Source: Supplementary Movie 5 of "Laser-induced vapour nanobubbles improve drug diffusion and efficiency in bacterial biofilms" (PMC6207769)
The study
The authors load bacterial biofilms with 70-nm cationic gold nanoparticles and fire nanosecond laser pulses at them, with the aim of making vapour nanobubbles around the particles. They test what this does to biofilm structure and to the action of the antibiotic tobramycin.

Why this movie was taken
It follows one site in a Staphylococcus aureus biofilm (grown 24 h in a glass-bottom dish) given 10 laser pulses (7 ns, 561 nm). Single-panel dark-field microscopy, 10x objective, no fluorescent marker: brightness is scattered light, from dense bacterial cell clusters and from any vapour bubbles present at that instant (lifetime under 1 µs; the camera is synchronised with the laser). The white circle is presumably where the pulse is delivered (beam about 150 µm wide). Labels read 't = 0' and 'pulsed laser irradiation'. There are 20 frames; the time between them is not given. Scale bar 100 µm.

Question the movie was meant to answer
What, if anything, does each successive laser pulse do to the light scattering and to the shape and position of the biofilm material, inside and outside the circle?

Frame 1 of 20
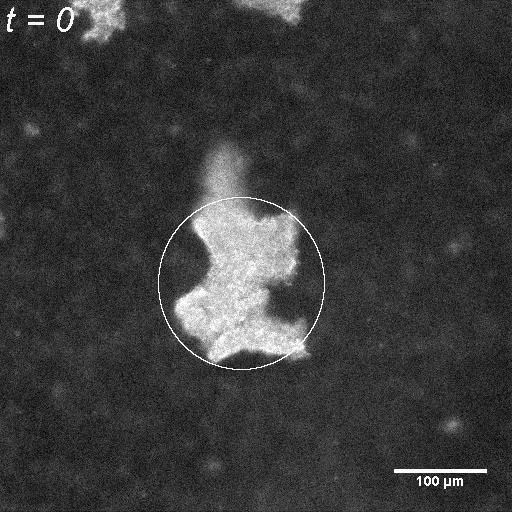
Staphylococcus aureus has built a dense, cohesive aggregate on the glass. In other work, its roughly 1 µm, non-motile cocci are held together by a matrix of polysaccharide (PNAG), extracellular DNA and proteins, in which the anionic DNA is thought to act as an electrostatic net linking positively charged proteins to the cell surfaces [PMC11188362]. That matrix makes the cluster behave as a soft viscoelastic solid and, with the slowed metabolism of its deeper cells, helps it tolerate antibiotics such as tobramycin. Cationic gold particles would be expected to bind the anionic walls and DNA rather than PNAG, which is itself positively charged [PMC4322838]. If they are present here, a pulse could vaporise water around them, and the expanding, collapsing bubbles would push neighbouring cells apart.

Before any pulse, the cluster is intact. Tightly packed cells scatter strongly across a continuous piece about 170 µm long that spans the target circle and covers roughly 60% of it, and its sharp, angular edges suggest a coherent sheet, perhaps a torn fragment. A blurred extension beyond the circle lies out of focus, so this part probably rises off the glass. Clusters at the edge of the field lie outside the target and can serve as local references, while faint specks are probably small or out-of-focus aggregates. Because these cocci cannot swim, any rapid displacement would have to come from external force, whether bubbles, heating or flow.

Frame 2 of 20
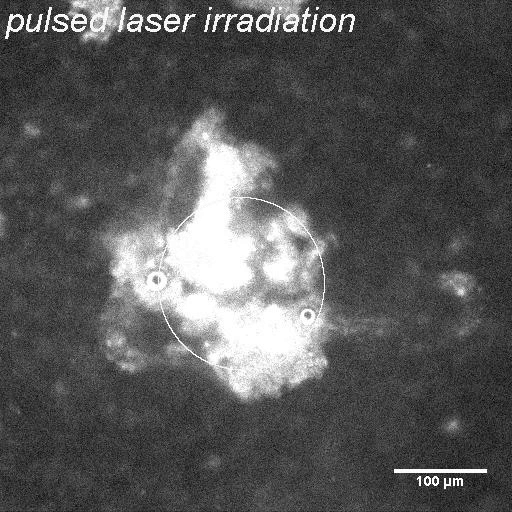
Irradiation has torn the cohesive cluster apart: cells and matrix are pushed outward in all directions, with debris about 75 µm beyond the original left edge and, on the right, a faint trail leading to a new clump roughly 140 µm beyond the circle. Dark gaps now divide the once continuous sheet. The clusters at the edge of the field stay in place, so this is a local burst with at least one far-reaching jet rather than general flow. This fits vapour bubbles expanding and collapsing around bound gold faster than the viscoelastic matrix can relax, so that it fractures.

The core and the raised extension beyond the circle now scatter to saturation, probably from vapour bubbles, although loosened or refocused cell clumps could contribute. Debris this far out seems unlikely to have travelled within one sub-microsecond bubble lifetime, so the image may include motion after the pulse or from an earlier one. Two ring-shaped objects about 20 µm across look like larger, coalesced bubbles; whether they persist will show if they hold gas. Fragmentation alone does not show that cells have died.

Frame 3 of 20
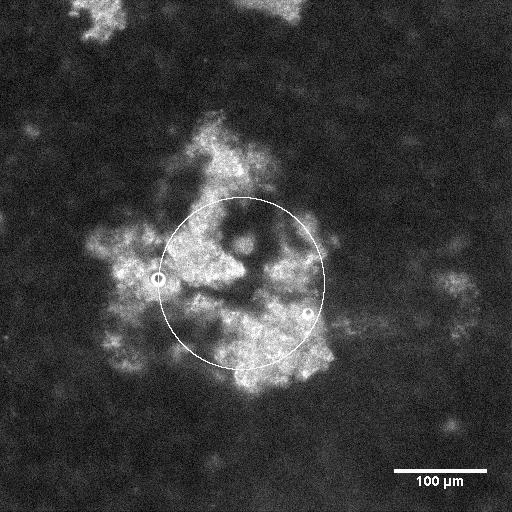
With the pulse over (the irradiation label is gone), the intense scattering has vanished while the tears in the biofilm remain. Scattering in the core and upper extension has returned to ordinary, grainy cell-cluster levels, so the flash in frame 2 came mainly from short-lived vapour bubbles rather than from loosened or refocused cells.

The pieces do not spring back together. Open water separates them, widest in the upper right of the circle, where a small rounded fragment sits alone. The left lobe has moved about 25 µm farther outward, and the distant right-hand debris has spread. The matrix has therefore fractured irreversibly on this timescale, though cells within each piece still hold together. The edge clusters have not moved.

Both ring-shaped objects persist but have shrunk by roughly a quarter. Vapour would have collapsed in under a microsecond, so they are probably residual gas bubbles, driven out of solution by heating, that are now redissolving.

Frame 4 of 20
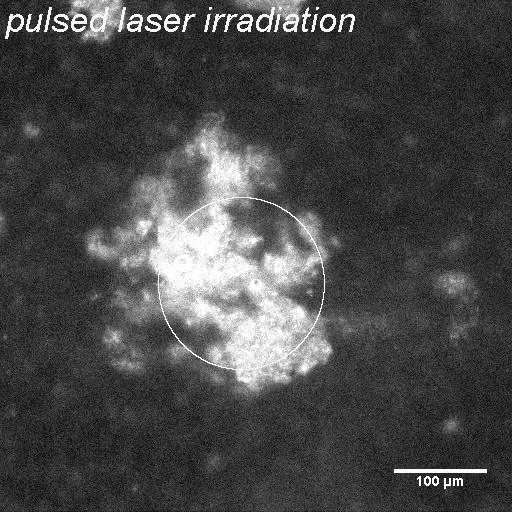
A second pulse makes vapour bubbles again in the torn biofilm, so some usable gold evidently remains. That is notable, because in other work with similar 561 nm, 7 ns pulses, gold particles fragmented after the first shot and formed bubbles only once or occasionally twice [PMC6106998]; particles shielded within clumps, or moved into the beam by the tearing, may be contributing. The response is uneven: the upper-left piece saturates, the lower mass brightens moderately, and the raised extension only a little. The difference could reflect local gold loading, cluster thickness or beam intensity.

The already fractured matrix yields further, but not simply outward. Material now forms a haze at the upper left outside the circle, and the left lobe thins beside it. Meanwhile the central gap partly fills, and the isolated fragment appears bridged to the upper-left piece. Bubbles may be pushing loosened pieces inward as well, though bubble scattering could mask some gaps. Distant debris and the edge clusters stay nearly in place, so the force remains local.

Both rings have left their old positions. One now sits near the centre and another is just discernible within the saturated upper-left piece. They could be displaced or new gas bubbles.

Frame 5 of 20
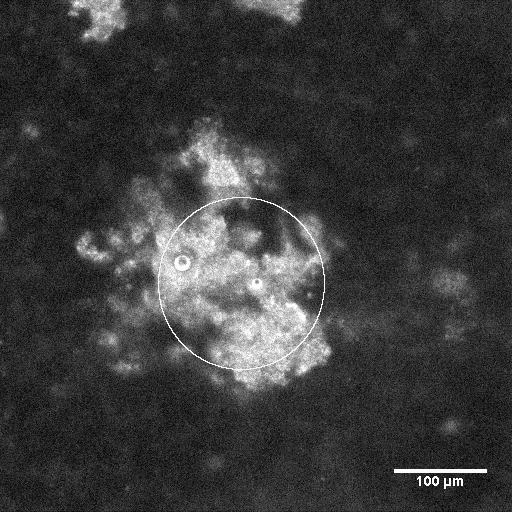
Once the second pulse's vapour bubbles have collapsed, the biofilm is left rearranged rather than healed. The saturated upper-left piece returns to the grainy scattering of packed cells, so most of its flash was again transient vapour. Material still spans the middle of the circle, so the partial filling of the central gap was real displacement. The apparent bridge to the isolated fragment fades to faint haze, which suggests bubble scattering produced much of it. The neck joining the upper-left piece to the raised extension is now fainter than after the first pulse, so that link has probably thinned or parted.

The left lobe lies about 10 µm farther out and has broken into small clumps, while the lower mass and the edge clusters hold position. Loosened, weakly anchored pieces evidently keep moving, probably carried by residual flow, whereas cells in the lower mass stay bound together and perhaps to the glass.

Two rings, about 17 and 13 µm across, now stand out where they could be made out during the flash. Their persistence fits residual gas bubbles, not vapour.

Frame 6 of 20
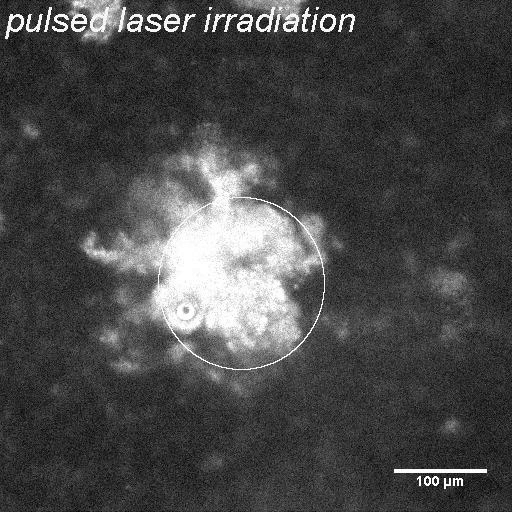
A third pulse makes vapour bubbles again, now across nearly all the biofilm inside the circle, and the pieces are drawn together. Saturation is greatest on the left, but the lower mass also flashes strongly, so gold there can still vaporise water.

The lower mass has shifted about 45 µm up and left while turning clockwise by roughly 15–20°, leaving dark water where its edge lay. Its outer part keeps its pattern of clumps through this turn, so its cells still cohere and it moves much like a rigid block, but I was wrong to suggest it might be bound to the glass. The raised extension also shifts toward the circle, joined by a bright neck, and the left lobe becomes a streak. Inward flow after bubble collapse, or heat-driven convection, could do this. The move is too large for one sub-microsecond bubble lifetime.

The upper gap looks filled, though bubble scattering may hide open water. One ring now sits at the lower left: a displaced gas bubble or a new one. Edge clusters remain fixed, so the force is still local.

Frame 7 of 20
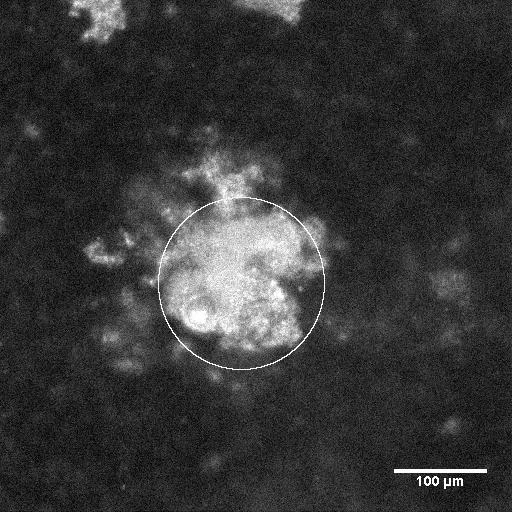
Once the third pulse's vapour bubbles have collapsed, the biofilm remains gathered inside the circle, so the inward shift was real displacement of cells and matrix. Scattering falls from saturation to cell-cluster levels. Material still fills most of the former upper gap, while a notch on the right and a dimmer area on the left remain. The pieces touch, but nothing here shows that their matrix has rejoined.

The lower mass keeps its new position and coarse grain, as expected if its cells are still bound together. The upper material looks smoother, probably because it has been lifted out of focus or loosened. The neck to the raised extension fades but persists, so bubbles supplied only part of its brightness. Likewise, the left streak resolves into a hooked clump and a small separate fragment.

The ring is now a bright, haloed spot about 10 µm away, probably the same residual gas bubble, moved or defocused. The edge clusters have not moved.

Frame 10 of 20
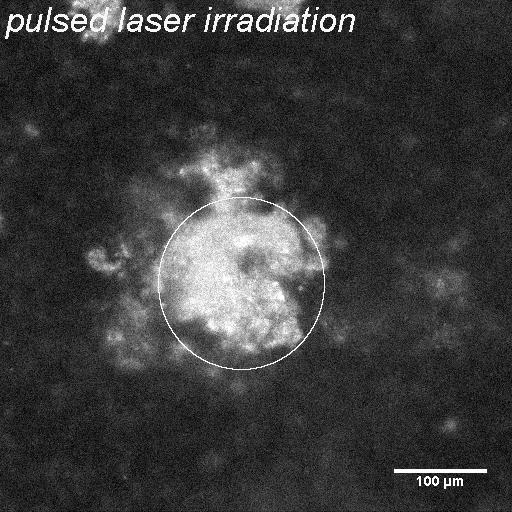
The biofilm now barely responds to the laser. The fourth and fifth pulses bring no saturating flash, only modest brightening over the packed cells and one small bright patch above the right-hand notch, whereas the third lit nearly the whole mass. Few vapour bubbles are probably forming. Earlier pulses may have fragmented much of the gold, as happens after one shot in other work [PMC6106998], or expelled it; weaker pulses, or a bubble flash missed by the camera, would be alternatives.

With less force acting, the lower block keeps its position and coarse grain, its cells still cohering. Softer material rearranges: the left flank thins at the fourth pulse, then fills in again, leaving a notch where the haloed spot sat. A dark pocket beside the right-hand notch becomes clearer, and the detached hooked clump curls tighter.

At the fourth pulse a concentric ring, probably that same gas bubble defocused, lies about 45 µm outward, then disappears, having dissolved or drifted off. Edge clusters stay fixed.

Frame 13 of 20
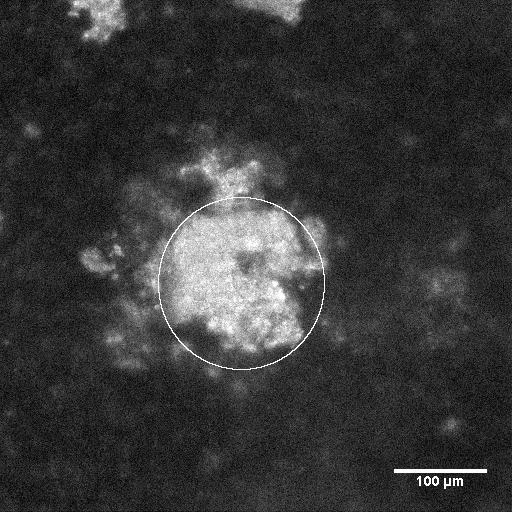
The biofilm has almost stopped yielding to the laser: the sixth pulse brings only slight, unsaturated brightening over the packed cells and no new tear. This strengthens the idea that little intact gold remains able to vaporise water, although missed bubble flashes are still possible. The small bright patch I noted above the right-hand notch persists between pulses, so it is mostly dense or raised cell material rather than vapour.

With so little force, the matrix holds the cells in one consolidated mass. The coarse-grained lower block, the dark pocket, both notches and the neck to the raised extension keep their places. Only soft margins change: the left flank draws back slightly from the circle, leaving a thinner fringe with a few small clumps just outside it, and the detached hooked clump drifts roughly 7 µm farther outward as its hook partly fills in, probably carried by weak residual flow. The edge clusters remain fixed. The earlier fractures do not close, and a quiet response says nothing about whether these cells are alive.

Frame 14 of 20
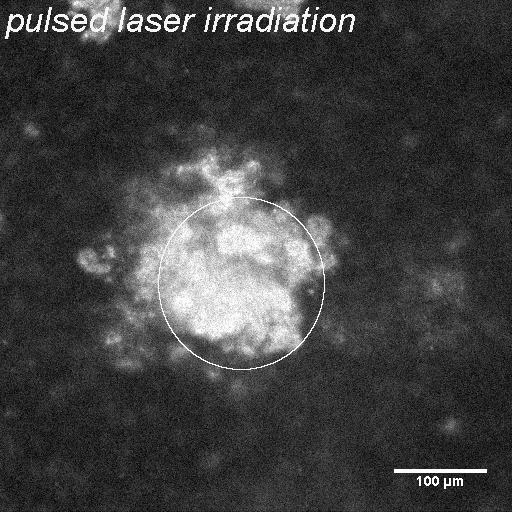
The seventh pulse makes the biofilm yield again, so I was too quick to say it had almost stopped responding. Some gold can evidently still vaporise water, perhaps particles in pockets that earlier pulses spared or that later rearrangement brought into the beam. Scattering rises towards saturation over the lower mass and in separate patches above it, while the edge clusters stay at about their previous level, as expected if local vapour bubbles add much of the light.

The consolidated upper material, nearly uniform before, now breaks into bright patches separated by dimmer lanes, probably where loosened cells have parted. Cells and matrix spread into the lower-left notch and thicken the left flank outside the circle, and haze fills much of the dark pocket. Bubble scattering could account for part of this filling. The hooked clump opens into a ring-like shape but hardly travels, and the edge clusters hold still, so the force remains short-range.

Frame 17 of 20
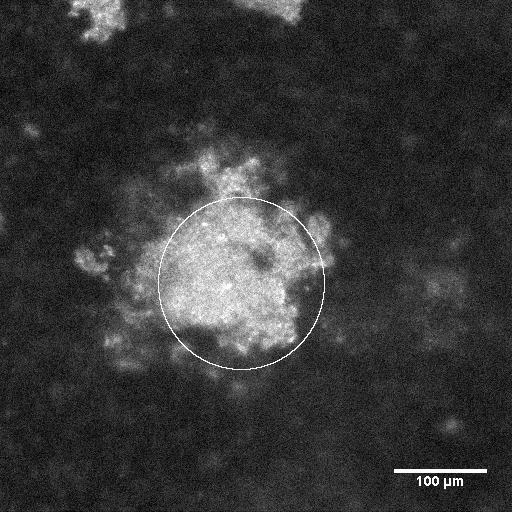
The biofilm still makes vapour bubbles, but its eighth pulse shifts cells and matrix only modestly. Scattering rises over the left and central mass and the neck, then falls back to cell-cluster level. The coarse lower-right block brightens little, perhaps because less usable gold remains there, yet it slips about 6 µm leftward as one piece, toward the rest of the mass, and stays there.

The lanes opened by the seventh pulse partly outlast its flash, so some loosened cells had really parted. By now the upper material forms a nearly continuous sheet again, probably as soft pieces settle together; contact does not show that the matrix has rejoined. The dark pocket stands out again, about 20 µm wide, so bubble scattering supplied much of its apparent filling. The lower-left notch has also reopened, but the thickened left flank outside the circle remains, so part of the outward spread was lasting.

A ring roughly 15 µm across appeared beside the pocket after the seventh pulse and was gone by the eighth: probably a residual gas bubble that dissolved or drifted. The hooked clump creeps only slightly outward, while the edge clusters stay fixed.

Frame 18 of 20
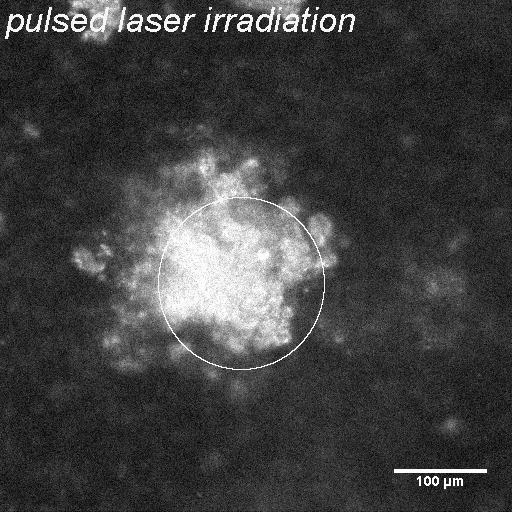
The ninth pulse drives the biofilm into strong vapour-bubble formation again, with the broadest saturation noted since the third. My earlier idea of steadily running out of usable gold therefore looks too simple. Rearrangement may keep bringing spared particles into the beam, or pulse energy and camera timing may vary. Bubble scattering dominates the left and central mass, while the upper-right material and lower-right block brighten less, again suggesting uneven gold.

The soft upper sheet parts once more into bright patches with dimmer lanes, so its pieces had probably settled together without a strong bond. Cells or bubbles spread past the circle at the upper left, and a bright spot about 10 µm wide replaces the dark pocket; bubble scattering could account for either. The lower block and the neck both shift about 5 µm leftward, yet the block stays coherent and the lower-left notch stays open. The hooked clump hardly moves, and what remains visible of the edge clusters stays fixed.

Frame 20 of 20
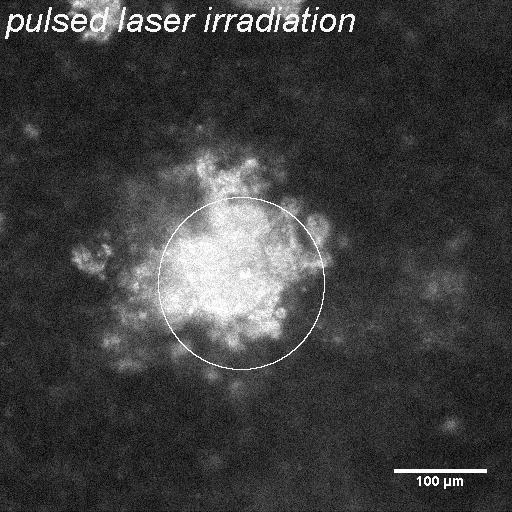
The tenth pulse makes vapour bubbles again in the biofilm, so usable gold remains to the end of the series. Between pulses, scattering fell back to grainy cell-cluster levels, and the bright spot beside the former pocket resolved into a ring about 10 µm wide. It was therefore probably a gas bubble outlasting the vapour, and the similar spot now about 20 µm down and left may be that bubble displaced.

The biofilm gathers inward again. Its upper-left margin draws back into the circle, the dim upper lane fills up to the neck, and the lower block shifts roughly 15 µm left and upward, still largely as one piece, carrying along a small rounded clump that already sat on its flank. Bubble scattering may exaggerate the filling, and no later frame tests it. The hooked clump and edge clusters stay put.

Overall, the pulses broke and rearranged one coherent cluster and partly dispersed it. Most material stays at the target, but between pulses the biofilm now covers nearly twice its original area, and about 30% of its scattering comes from outside the circle, against about 9% at the start. Looser packing would probably ease tobramycin's entry, but this movie shows neither drug penetration nor killing.

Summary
A *Staphylococcus aureus* biofilm behaves as a soft solid: non-motile cocci held together by an adhesive matrix that, in other work, contains PNAG, extracellular DNA and proteins. Times are frame numbers, because the interval is unknown. In frame 1 the cluster is one continuous sheet. The first pulse (frame 2) probably vaporises water at bound gold, and the biofilm tears and spreads outward. In frame 3 the flash is gone but the gaps remain and the material covers about twice its former area, so the matrix has fractured rather than stretched. The second pulse (frame 4) rearranges the pieces, and by the third (frames 6–7) they are drawn inward, the lower block moving about 45 µm and turning by 15–20° while still cohering. Pulses four to six (frames 8–13) bring little flash and shift only soft margins. Pulses seven to ten (frames 14–20) brighten the mass again to varying degrees, part and resettle its softer upper cells, thicken the left flank outside the circle, and move the lower block leftward in steps, the last about 15 µm left and upward. Edge clusters stay fixed throughout. The biofilm ends broken, rearranged and partly dispersed: most of it is still at the target, but it is nearly twice as wide in area, with about 30% of its scattering outside the circle, against 9% at first.

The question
The movie answers this partly. It shows clearly that pulses produce transient scattering and lasting rearrangement of the targeted biofilm. Frames 1–3 show it best: a flash, then gaps that outlast it. Frames 6–7 confirm inward displacement. The effect differs between pulses: weak for four to six (frames 8–13), stronger again at seven and nine (frames 14, 18). Outside the circle, the raised extension is reshaped and debris lands nearby, with one clump about 140 µm away, while edge clusters do not move. Dispersal is mostly abrupt, at the first pulse, followed by gathering at the third and a small outward spread from the seventh. Pulse ten's displacement (frame 20) has no post-pulse check. Vapour is inferred from the flash's transience; without gold-free or laser-only controls, this movie cannot prove the cause, nor show killing or drug entry.

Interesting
Cohesion varies within one biofilm. The lower block travels and turns as one piece while upper material parts and resettles, and edge clusters, outside the beam, stay put. Matrix composition or packing may differ, and cohesion may exceed attachment to glass. I am fairly sure of the behaviour, unsure of the cause. Test: stain PNAG and extracellular DNA, or pretreat with dispersin B or DNase, before pulsing.

The vapour response weakens, then recovers. This is unexpected, because in other work gold particles fragmented after one such pulse and made bubbles only once or occasionally twice [PMC6106998]. Rearrangement may bring spared gold, held in dense pockets of cells, into the beam. Confidence is low, because pulse energy or camera timing could vary. Test: log energy, map gold before and after each pulse, and detect bubbles independently.

Broken pieces gather inward, and ring-shaped objects outlast the flash. In the same study's *Pseudomonas aeruginosa* movie, round bright objects up to about 55 µm across also persist between pulses, and in other work dissolved air lets light-heated bubbles last minutes [PMC4685194], so residual gas bubbles are probable here. Those bubbles, heat-driven flow or uncut matrix strands could pull cells together, possibly limiting dispersal. The gathering after the third pulse is clear; the mechanism is a guess. Test: high-speed imaging with tracer beads, in degassed and normal medium.

